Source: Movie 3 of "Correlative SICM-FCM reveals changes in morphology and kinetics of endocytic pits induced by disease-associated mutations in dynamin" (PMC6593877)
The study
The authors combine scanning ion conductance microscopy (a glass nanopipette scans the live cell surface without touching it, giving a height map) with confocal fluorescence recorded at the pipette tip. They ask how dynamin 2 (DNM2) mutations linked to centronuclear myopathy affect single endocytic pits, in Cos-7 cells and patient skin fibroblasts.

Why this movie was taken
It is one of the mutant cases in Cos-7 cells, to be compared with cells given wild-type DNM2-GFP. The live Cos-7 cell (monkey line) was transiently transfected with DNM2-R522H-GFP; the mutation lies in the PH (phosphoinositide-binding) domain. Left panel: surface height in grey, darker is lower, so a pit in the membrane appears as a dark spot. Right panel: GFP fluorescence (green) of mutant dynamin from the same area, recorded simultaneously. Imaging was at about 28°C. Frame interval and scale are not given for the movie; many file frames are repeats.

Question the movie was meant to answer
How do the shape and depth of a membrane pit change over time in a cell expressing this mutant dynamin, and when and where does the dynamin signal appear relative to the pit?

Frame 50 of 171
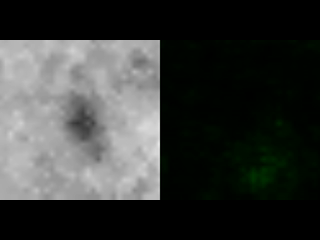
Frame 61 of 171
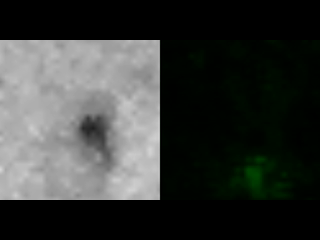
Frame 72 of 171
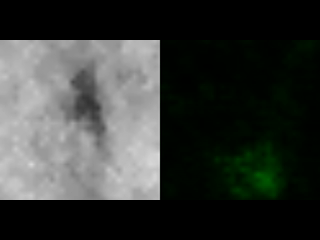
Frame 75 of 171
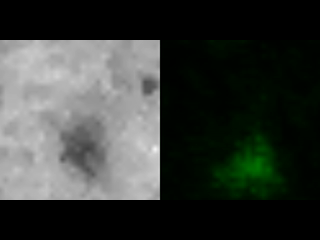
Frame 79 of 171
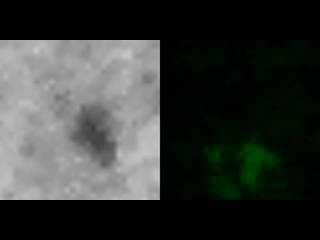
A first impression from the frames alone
The mutant patch travels past the pit and then stops, so the overlap may be passage rather than recruitment. Seen: measured against the pit, the DNM2-R522H-GFP patch starts on one flank (50-72), comes closest at about 75-120, swings to an adjacent flank and then holds a roughly constant separation from about 139 on. By eye the path drifts in one overall direction, despite large jitter, and the patch centre misses the pit core. Once stopped, it jumps together with the pit (158-161). Known: dynamin recruited to a pit should appear at the pit and stay with it until closure. Inference: this looks like an independent structure passing by and then anchoring, such as an endosome, a mobile flat clathrin structure or a mutant dynamin aggregate. The overlaps at 75, 83 and 118-120 would then mostly mark closest approach. A slow change in registration between pipette and laser focus is a serious rival. It would have to be progressive and then stop.

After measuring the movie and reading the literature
Re-centring and drift confound a "travelling" dynamin patch
In one movie the glowing mutant dynamin patch slides about 0.8 micrometres past a membrane pit, but the height scan itself drifts and appears to be re-centred several times, so the slide may well be a growing mismatch between the two images, and the apparent stop and joint jump do not show that the patch anchored.

The question is whether mutant dynamin comes to this pit or merely goes by. The decisive test, beads visible in both channels, cannot be run, so the cause below is inferred from one pit and one patch.

The paper reads the movie as late targeting of DNM2-R522H to a coated pit. The first reader saw a patch that travels past, stops, and then jumps with the pit.

The relative motion is real in the pixels. Across 34 scans the patch slides about 80 px (roughly 0.8 um, scale inferred) from right to left of the pit, with rank correlation -0.96. It is closest at frames 75-125 and never centred on the pit.

The second half of the story is not supported. Pit and patch jump together not once but in 4 of 34 transitions, nearly evenly spaced; three precede the supposed stop (p=0.0002). Surface texture with the pit excluded makes the same jump when the four are pooled, clearly in two taken singly and weakly in the other two, including 158-161. Between jumps, texture and pit drift back together. I infer a drifting scan re-centred on the pit. The stop is favoured by only 2 AIC units in x, and the patch is then cut by the field edge.

This also suggests a cause of the slide. GFP takes the jumps but follows the drift between them only partly, and most of the offset accrues there. A pipette drifting off the laser axis would do this. In the paper's other movies clathrin-GFP, expected on pits, is offset by about 40 px (movie 6) or wanders by about 30 px (movie 5), and wild-type dynamin lies about 40 px below its pits (movie 1). A careful AFM-confocal study measured 27 nm.

Several results go against drift. The rate is high and uneven, GFP lags at 90-125 but follows at 129-158, movie 6's offset is static, and a patch truly moving in a drifting sample would look much the same. A separate structure remains possible at about one in four; enlarged R522H-clathrin structures are known in fixed cells.

One practical point: the paper's arrow for dynamin appearance (06:49) falls on frame 50, just after a jump brought a patch already at the lower edge into view. Total GFP later rises two- to three-fold, so brightening may be partly real. For this pit alone, the time and place of recruitment are not secure; the paper's other R522H pits were not examined.

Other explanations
1. Independent dynamin structure (endosome, flat clathrin patch, aggregate) moving relative to the pit, about 25%. For: directed trend, uneven rate, irregular patch that misses the pit core. Against: needs cell motion that partly cancels a measured scan drift; large offsets also occur with clathrin-GFP. Its anchoring step has no support of its own: joint jumps also occur 3 times before the stop.
2. Mixture, about 20%: some drift plus real spreading, loss or remodelling of a patch at or near the pit. For: shape changes; GFP total rises from 48 at frame 47 to 100-172 from frame 75. Against: nothing specific; hard to test here.
Genuine recruitment to this pit is compatible with the drift explanation but not shown: the patch crosses in from the lower field edge (edge signal at frames 8-47), and GFP under the pit is near zero in most scans from 129.
3. Sample drift alone: rejected as sole cause, since both channels would move equally.
4. Tracking noise or edge clipping: cannot make the dx trend (truncated Gaussian fit, slope -0.71), but weakens the stop.
5. Pit moving over the surface: not supported; pit-excluded texture drifts at the pit's rate.

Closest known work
PMC5953504 (opened) is nearest: HS-AFM plus confocal in COS-7, probe aligned by its own fluorescence, pit-to-clathrin offset 27+-20 nm (n=7), dynamin on the pit from an early stage. Same kind of live height-plus-fluorescence test; here the offset is roughly 0.2-0.6 um and changes with time.
PMC6593877 (opened): source; reports late recruitment, no offset analysis.
PMC3214065 (opened): fixed COS-1; R522H and other CNM mutants on enlarged clathrin-positive structures, not on microtubules; no live tracking.
PMC8316521 (opened): SICM with super-resolution, registered by image features.
PMC2731173 (search result only): coated pits and plaques.
Left as new: only the measured offset and common jumps in this one movie; a caution, not a biological finding.

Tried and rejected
Whole-movie texture registration without separating blocks was ambiguous; pooled by block it was clear. Texture at single jumps confirmed only 2 of 4 clearly, and windows away from the jumps also gave some weak upward peaks. GFP with the patch masked gave near-zero or inconsistent peaks: uninformative. Constant pipette drift with still GFP: rejected as a full account. Excess offset change at jumps: none found (p=0.26 in dx). The pit's halo driving the texture result: a 50 px mask and a fixed side-strip mask gave the same shifts. Movie 4 offsets were unstable.

